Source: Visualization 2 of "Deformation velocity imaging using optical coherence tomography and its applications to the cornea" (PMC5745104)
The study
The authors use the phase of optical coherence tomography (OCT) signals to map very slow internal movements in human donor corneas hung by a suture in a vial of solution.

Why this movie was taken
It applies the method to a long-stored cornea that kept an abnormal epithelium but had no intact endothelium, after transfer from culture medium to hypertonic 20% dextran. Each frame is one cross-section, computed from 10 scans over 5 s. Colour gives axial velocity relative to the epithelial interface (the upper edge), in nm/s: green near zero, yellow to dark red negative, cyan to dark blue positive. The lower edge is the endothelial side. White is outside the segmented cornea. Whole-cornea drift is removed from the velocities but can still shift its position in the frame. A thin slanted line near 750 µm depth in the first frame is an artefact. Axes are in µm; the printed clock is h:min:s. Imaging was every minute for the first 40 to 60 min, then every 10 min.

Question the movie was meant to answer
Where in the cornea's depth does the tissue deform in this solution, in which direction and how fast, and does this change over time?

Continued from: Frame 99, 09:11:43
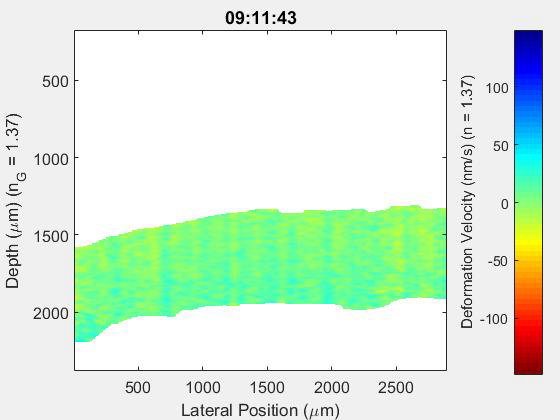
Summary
The stroma's proteoglycans draw in water, and without an intact endothelium this stored cornea began swollen, about 1.2–1.5 mm thick with a folded posterior face. In 20% dextran, water probably left across the bare back surface. At 00:00 only the rear 200–250 µm was compressing, and this layer followed every fold. It then deepened steadily, to about 260–390 µm at 00:13, 450–490 µm on the flanks at 00:32 and 550–670 µm at 00:45, while the posterior face moved toward the epithelium at roughly 60–120 nm/s.

By 01:11 strain reached most of the stroma, and in the centre the rear third was mainly being carried forward, probably already near osmotic balance. Compression weakened by 01:41, spread nearly evenly through the depth, and reached zero by about 03:30, with the cornea near 530 µm. A weak opposite strain followed: slow expansion at about 04:30–05:50, a pause, then a rise from about 07:00 to +7 to +10 nm/s at the rear by 09:11, with mean thickness near 590 µm.

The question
The movie answers this clearly for depth, direction and timing, but only partly for exact rates and regional detail. Deformation starts in the posterior stroma, as compression toward the epithelium at about 100 nm/s (00:00:00, 00:06:00). It spreads forward throughout the first hour, by about 10 µm a minute on the flanks between 00:13:00 and 00:45:00, while the back slows gently from about 90 to 70 nm/s centrally. It fades (01:41:42), stops (03:51:42) and weakly reverses (09:11:43). The smooth early thinning and the converging faces support the sign. Rates are less certain: from 00:13 to 00:45 the outline thinned about 1.6 times faster than the velocities predict, perhaps through changed sections. Columns and stationary reflections limit local readings, but averaging across the section reveals changes of a few nm/s. The velocities after 03:51 add up to about 65 µm of expansion, against about 58 µm gained by the outline. A structural sequence of the same cornea continues to thicken, to about 680 µm at 18:31.

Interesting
1. The stroma just beneath the abnormal epithelium hardly strained for most of the first hour. The epithelium may still block water loss, or the anterior lamellae may be stiffer and less swollen; in other damaged corneas oedema is greatest in the posterior third (PMC5493790). The front stayed quiet after it sank away from the stationary reflection above it, probably the vial wall, so contact with the wall is not enough to explain it. Removing the epithelium, or sealing the back, in paired corneas would separate these.

2. Compression travelled forward like a front, and in the centre the rear third almost stopped shrinking while lamellae ahead continued (01:11:41). Water from deeper tissue may be crossing a matrix already near balance, whose permeability falls as it compacts (PMC5969749). The forward spread is well supported; the plateau is brief, central and partly overlapped by a reflection. Confocal Raman measurement of water by depth would test this.

3. The late reversal suggests that a dextran bath does not hold this cornea at a fixed thickness. Dextran can enter stored corneas (PMC3501186) and weaken the osmotic pull, but it would also raise the refractive index and lengthen the optical path. The positive gradient is convincing, its cause a guess. Fluorescent dextran, weighing the cornea, and an impermeable polymer as control would distinguish these. The right flank's faster compression, which appeared only after the section changed near 00:10, needs volumetric OCT of a firmly mounted cornea.

